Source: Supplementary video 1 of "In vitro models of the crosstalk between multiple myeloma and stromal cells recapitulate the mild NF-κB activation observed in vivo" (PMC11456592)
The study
The authors tag the NF-κB subunit p65 at its own gene with the yellow fluorescent protein Venus (YFP), in the human myeloma line MM.1S and the bone marrow stromal line HS-5. They film living cells alone, under medium flow, or together, and measure the ratio of nuclear to cytoplasmic p65 signal in single cells.

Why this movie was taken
It belongs to the live imaging of tagged p65 in single cells. The caption gives only the video number. The round, loosely packed cells fit p65-YFP MM.1S cells, and the treatment is most probably TNF-α (10 ng/ml), but neither is labelled; static culture or flow is also not stated. Green is p65-YFP; no separate nuclear stain is shown. Single panel, confocal, 34 frames. The methods give one image every 6 min for live imaging, but no clock or scale bar is printed. In static experiments about 60 min were recorded before the stimulus was added; whether this file includes that period is unknown.

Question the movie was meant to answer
Where is p65 within individual cells, does this change over time, and how alike are the cells?

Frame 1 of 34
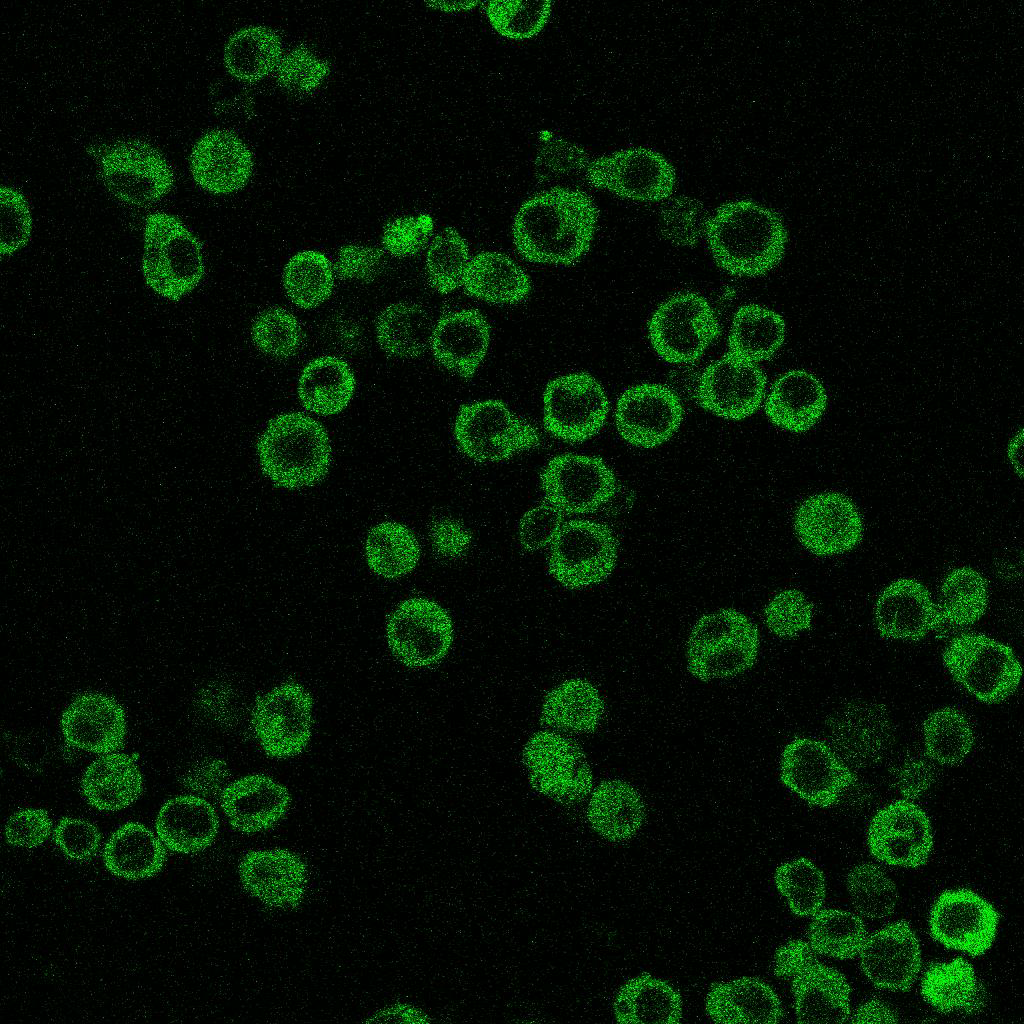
These round cells, most probably MM.1S myeloma plasma cells, carry Venus on their own p65, so the signal reports where the endogenous transcription factor sits. In other cells p65, mostly paired with p50, is held in the cytoplasm by IκB proteins, which mask its nuclear import signal and help carry it back out. TNF-α makes IKK phosphorylate IκBα, which is then degraded, and p65 enters the nucleus to switch on target genes. One of these is IκBα itself, which can pull p65 back out. The film asks how far each cell moves its p65, when, and how uniformly.

At present most cells look to be at rest: p65 fills a cytoplasmic ring around a darker nucleus, often pushed to one side, as is usual for plasma cells. The nuclei are not empty; weak signal inside them probably reflects slow shuttling or low basal activity, which is common in myeloma, plus some out-of-focus light. A minority are evenly filled, which could mean p65 in both compartments, but a confocal slice missing the nucleus would look the same. Total p65 also differs between cells, and a few very bright, irregular ones may be stressed or dying. Whether stimulus has been added cannot be told from this frame.

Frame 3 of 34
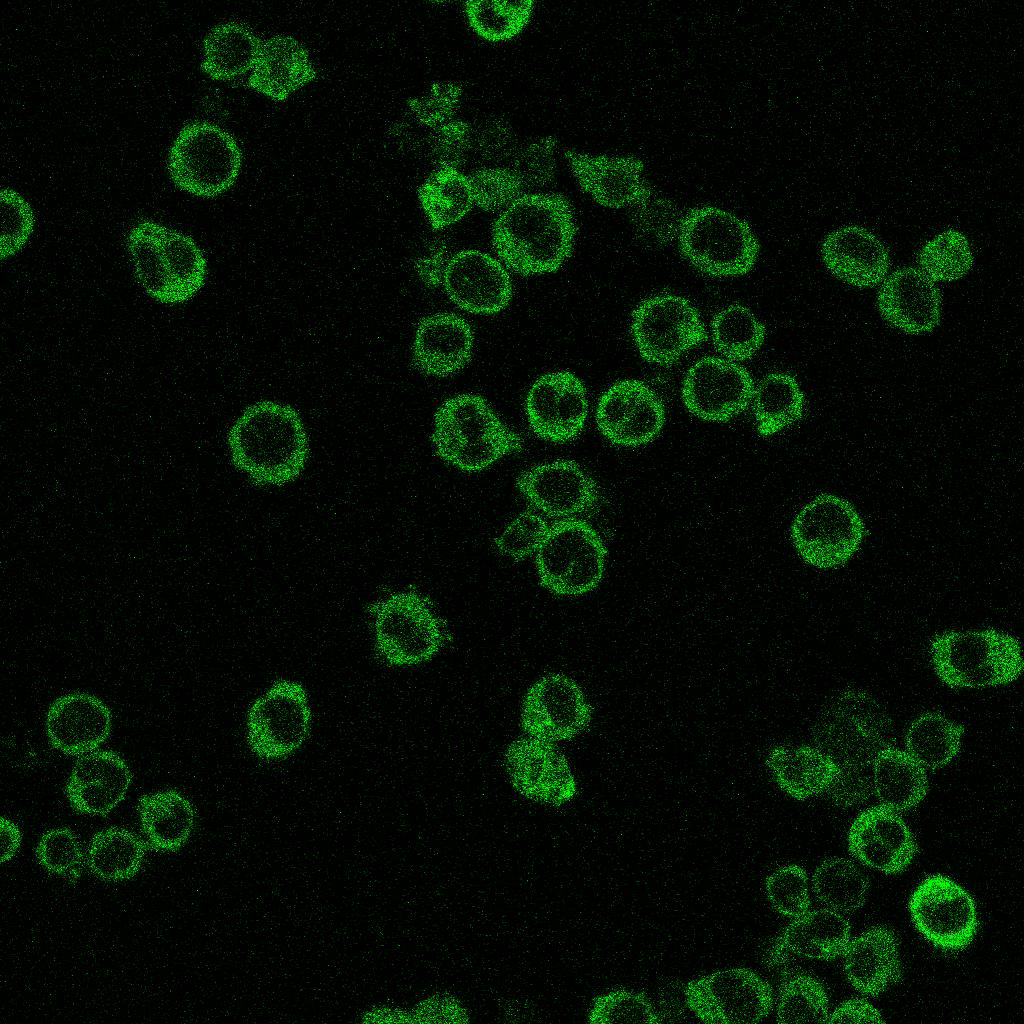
P65 stays mainly cytoplasmic in the cells that can still be followed, with no sign yet of coordinated nuclear entry. Their nuclei look emptier than before, but this is probably not rapid export. Two round cells that had looked evenly filled now show a cytoplasmic ring around a dark nucleus, and the upper one is also wider in section, as expected if the optical slice now passes nearer its middle. That favours the slice explanation for at least some of the evenly filled cells.

Between the last two frames many loosely held cells disappear, including most of a cluster, and a new trio arrives, while others keep their arrangement. MM.1S cells adhere weakly, so moving fluid probably carried some away. That could be addition of TNF-α, but a flow change or handling would look the same. If it was TNF-α, little nuclear p65 is expected yet: in other cells, IκBα loss and import usually take about 15–30 minutes to peak.

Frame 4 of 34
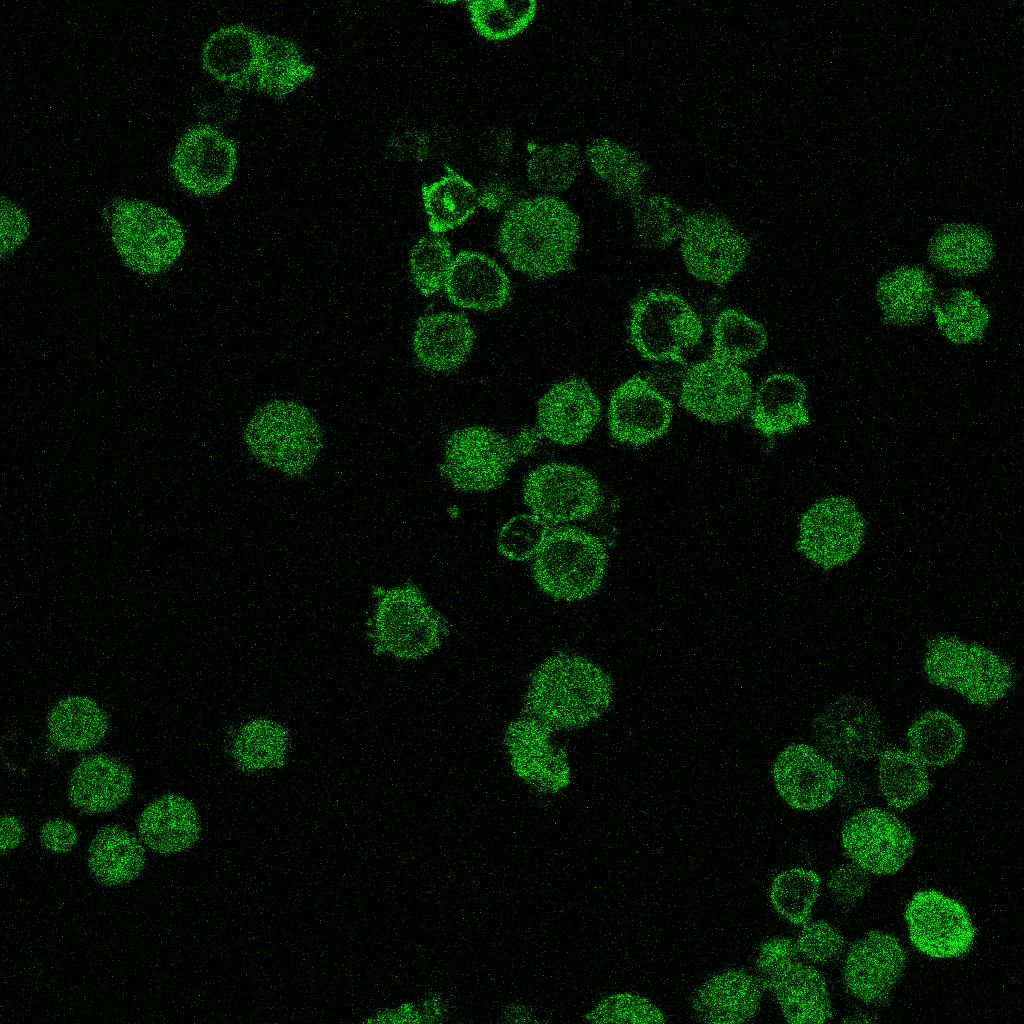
Most of the myeloma cells have now let p65 into the nucleus, nearly together, within one interval (nominally 6 min). Nuclei that were dark in the previous frame now match their cytoplasm, so nuclear and cytoplasmic p65 are roughly equal. A focus shift is unlikely to explain this: an isolated cell whose nucleus filled most of its section is now evenly filled at almost unchanged width, and filled cells sit beside cells that still show rings.

This synchrony fits TNF-α arriving around the earlier fluid disturbance, with IKK probably causing IκBα loss and freeing stored p65; import needs no new p65 synthesis. Small dark spots in some filled cells are probably nucleoli, which p65 leaves empty.

The cells differ in response. Some nuclei have only partly filled, while a minority, several of them small or angular, keep p65 out. They may be slower, insensitive or unhealthy; later frames should separate delay from failure to respond.

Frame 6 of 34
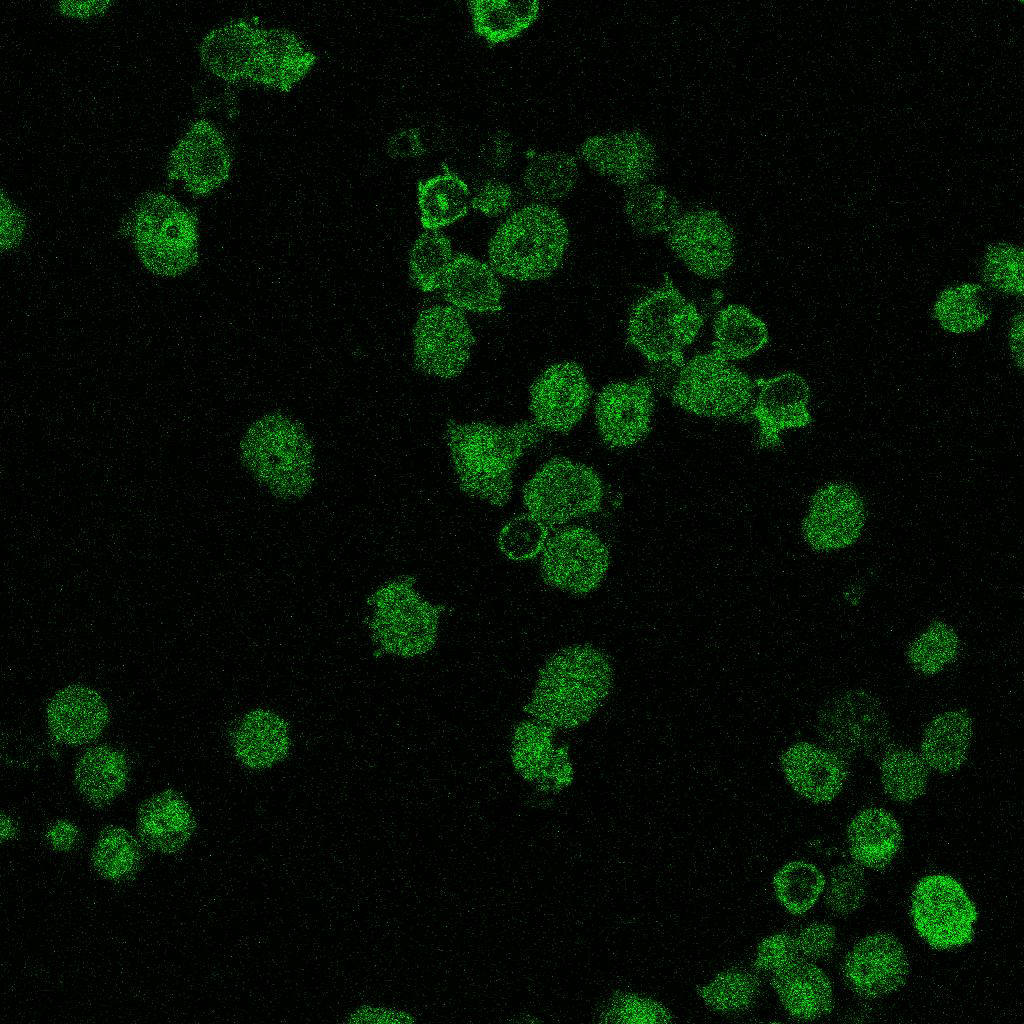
Most of the cells that lagged are now importing p65 too, so their earlier rings meant delay rather than failure to respond. In the central group, a cell with a dark nucleus two frames ago (nominally 12 min) first evened out, and its interior is now brighter than its rim, around a dark spot that is probably a nucleolus. Other slow cells, including the left one of the pair at the top, have lost most of their ring.

In several cells p65 has passed equality and now looks concentrated in the nucleus, so import is still outrunning export. This suggests that IκBα remains low and has not yet been resynthesised enough to pull p65 out. The cells do not brighten overall, which fits redistribution of existing p65.

A few small or angular cells still exclude p65, and now look more like true non-responders, perhaps unhealthy or lacking receptor signalling. Some responding cells also become less round; whether this is linked to NF-κB cannot be told.

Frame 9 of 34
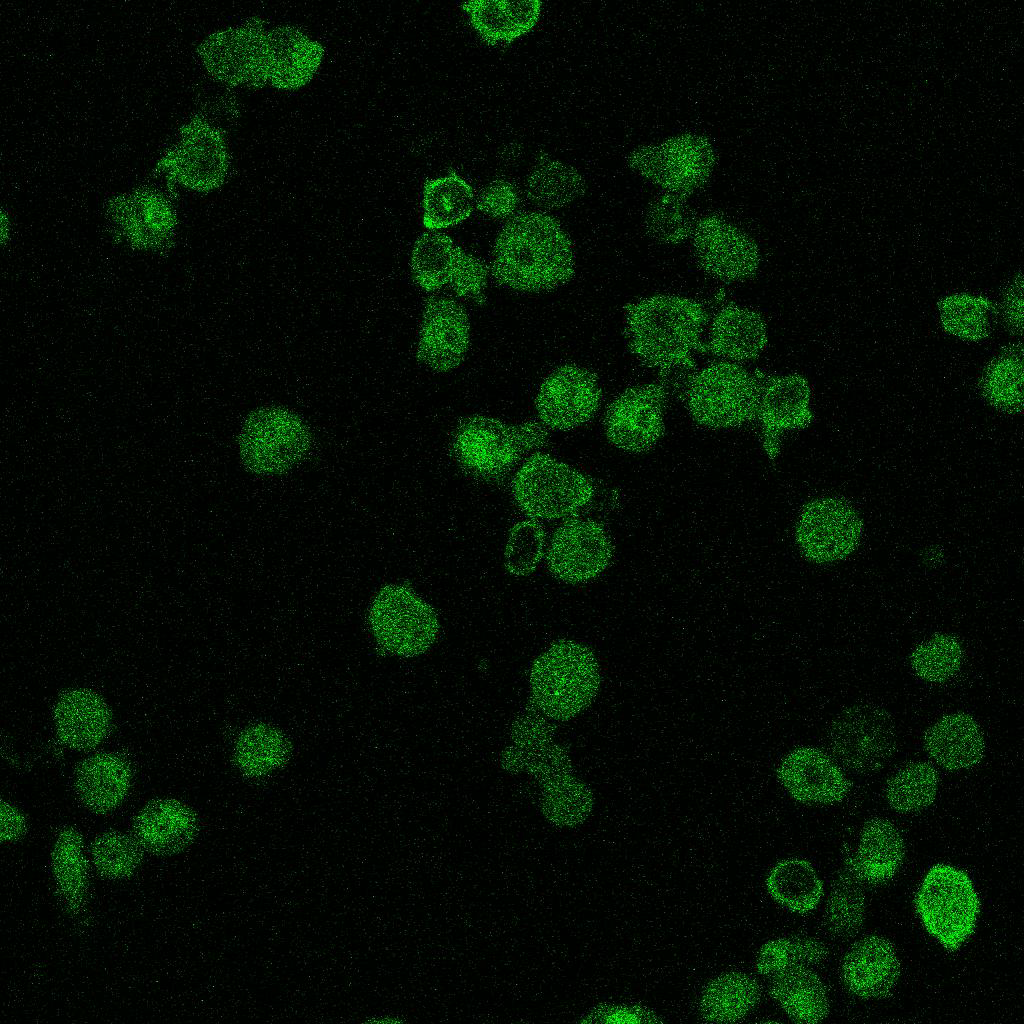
Nuclear p65 is now holding near a plateau in most myeloma cells. About 30 min (nominal) after the synchronous entry, their nuclei still match or exceed the cytoplasm, and some, including one in the central group and one at the upper left, have a distinctly brighter interior. Import and export are probably close to balanced, with IκBα still too low to clear the nucleus.

One responder is failing. The notched cell below the central group becomes lobed and swells out a round balloon over the last two intervals, probably the start of death by membrane failure; handling, poor health or the stimulus could each be the cause.

One apparent non-responder was only slow: the small cell beside the large, spiky-edged one filled gradually over the next two intervals. Its tailed, angular neighbour still has a dimmer nucleus. By contrast, two small ring-like cells exclude p65 throughout. A third, bright and angular, keeps a dark interior with a compact bright body inside it, and this pattern has not changed since frame 4. It is probably a dead or dying cell, so it says little about signalling.

A few responders, such as the isolated cell right of the central group, show a slightly clearer rim. This could be first export driven by new IκBα, but cells are moving through the optical slice.

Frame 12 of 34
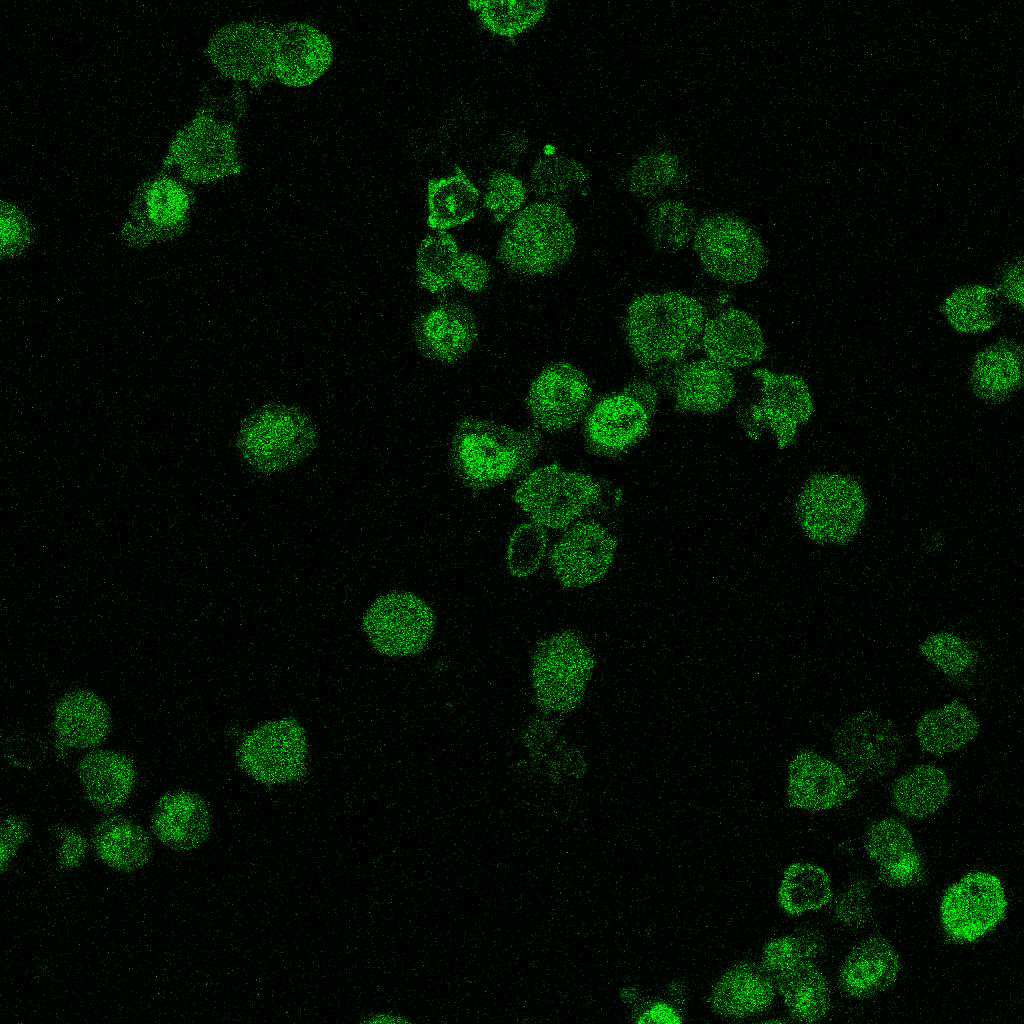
Nuclear p65 is still high, and a subset of cells has concentrated it further, about 48 min (nominal) after the synchronous entry. Two neighbours in the central group now have nuclei clearly brighter than their cytoplasm, around dark spots that are probably nucleoli; in the right-hand one the contrast built up over the last two intervals. In these cells import probably still outweighs export. Many others stay near equality, so the cells share their timing more closely than the depth of their response.

The ballooned cell below the central group has emptied: about half its signal goes in one interval, and by now only a faint granular outline remains, while the cell touching it keeps its brightness. Its membrane has probably ruptured and released soluble p65; in other cells, soluble fluorescent probes escape suddenly when necrosis permeabilises the membrane (PMC5253725).

The possible early export I noted is not supported: the isolated cell right of the central group is evenly filled again. In many other cell types IκBα feedback is already lowering nuclear p65 by this time. Its absence here suggests continued IKK activity or weak, late IκBα recovery, though neither is measured.

The tailed, angular cell has lost most of its dark nucleus, perhaps through late import, but it is also changing shape. The clearest ring-like cells still exclude p65.

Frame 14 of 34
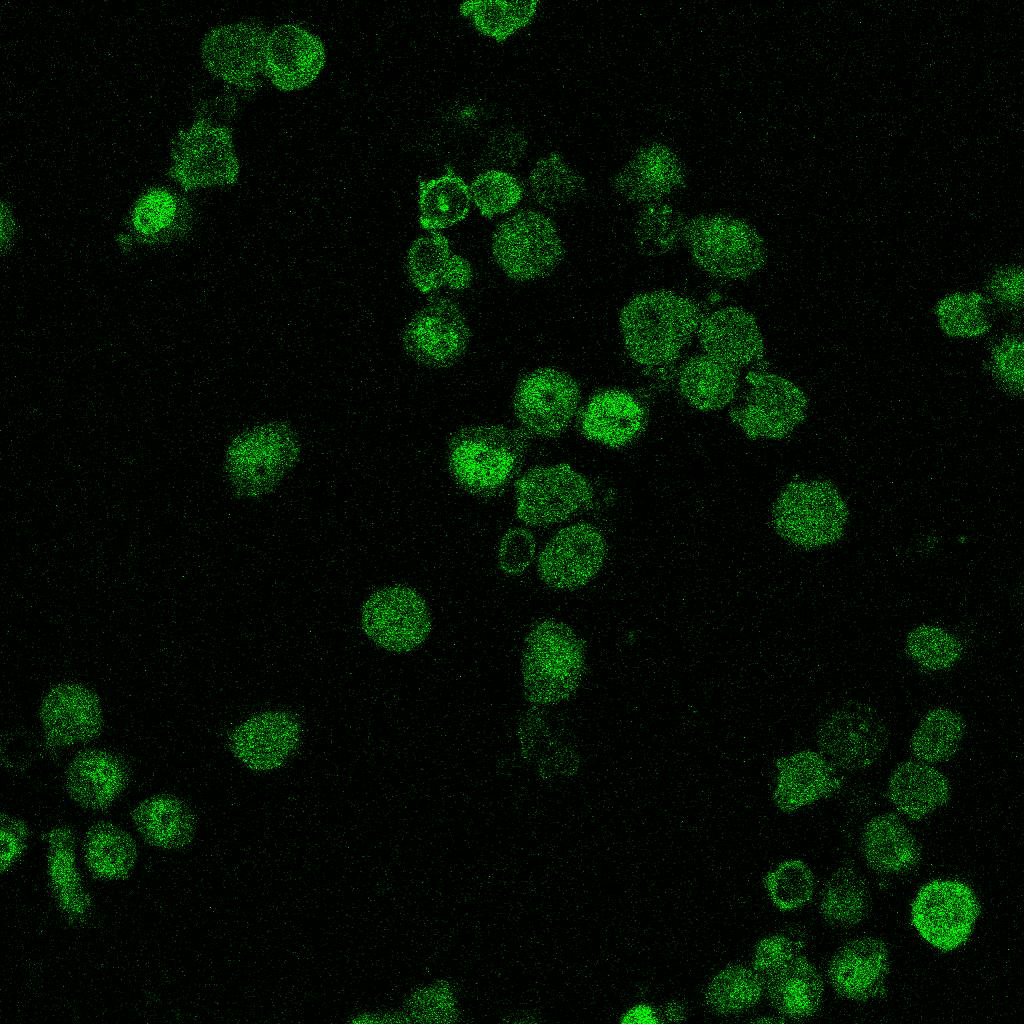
Nuclear p65 persists in most myeloma cells about 60 min (nominal) after the synchronous entry, so there is still no collective export. The upper cell of the central group has loaded its nucleus slowly: its interior had already edged above its rim and is now a little brighter again, around a dark spot that is probably a nucleolus. It follows, more weakly, its two neighbours and the upper-left cell, whose nuclei stay strongly loaded. Import therefore still wins in some cells, probably because IKK continues to limit IκBα recovery.

Many other cells remain near equality, so the spread in response depth is lasting rather than a matter of timing alone. The right cell of the top pair shows a clearer rim around a dimmer interior; this may be early export, but one cell turning in the optical slice would look the same.

The ring-like cells still exclude p65. Two, below the central group and at the lower right, are smaller in section, which may reflect shrinkage of unhealthy cells or a shifted slice.

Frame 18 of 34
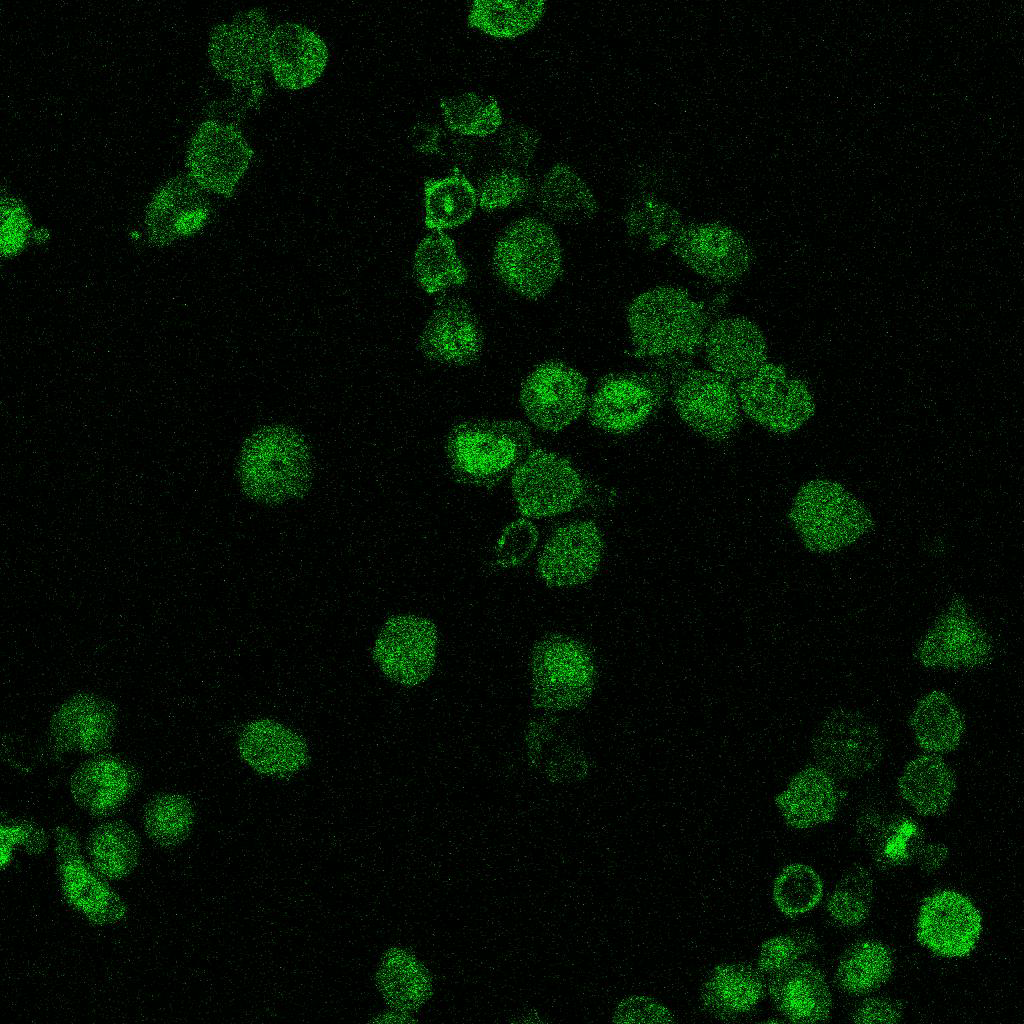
Nuclear p65 is still held in most of the myeloma cells about 84 min (nominal) after the synchronous entry. The central trio keeps nuclei brighter than their cytoplasm, while many others stay near equality, so there is still no population-wide export. Continued IKK activity remains the likeliest reason, though a p65 pool slow to leave for other reasons would look the same.

Two cells take a different course. In the lower-right group, one cell gathers its signal progressively into a small, intense bar within dim cytoplasm, with faint fragments beside it. This is probably nuclear condensation in a dying cell; a mitotic plate is less likely, since mitotic chromatin usually excludes most transcription factors. The upper-left loaded cell now shows only a small bright wedge, either a deforming nucleus or one partly out of the slice.

The right cell of the top pair keeps its rim, making local export more plausible. The lower-right ring cell is round and slightly wider again, so its earlier narrowing was probably not shrinkage; it still excludes p65.

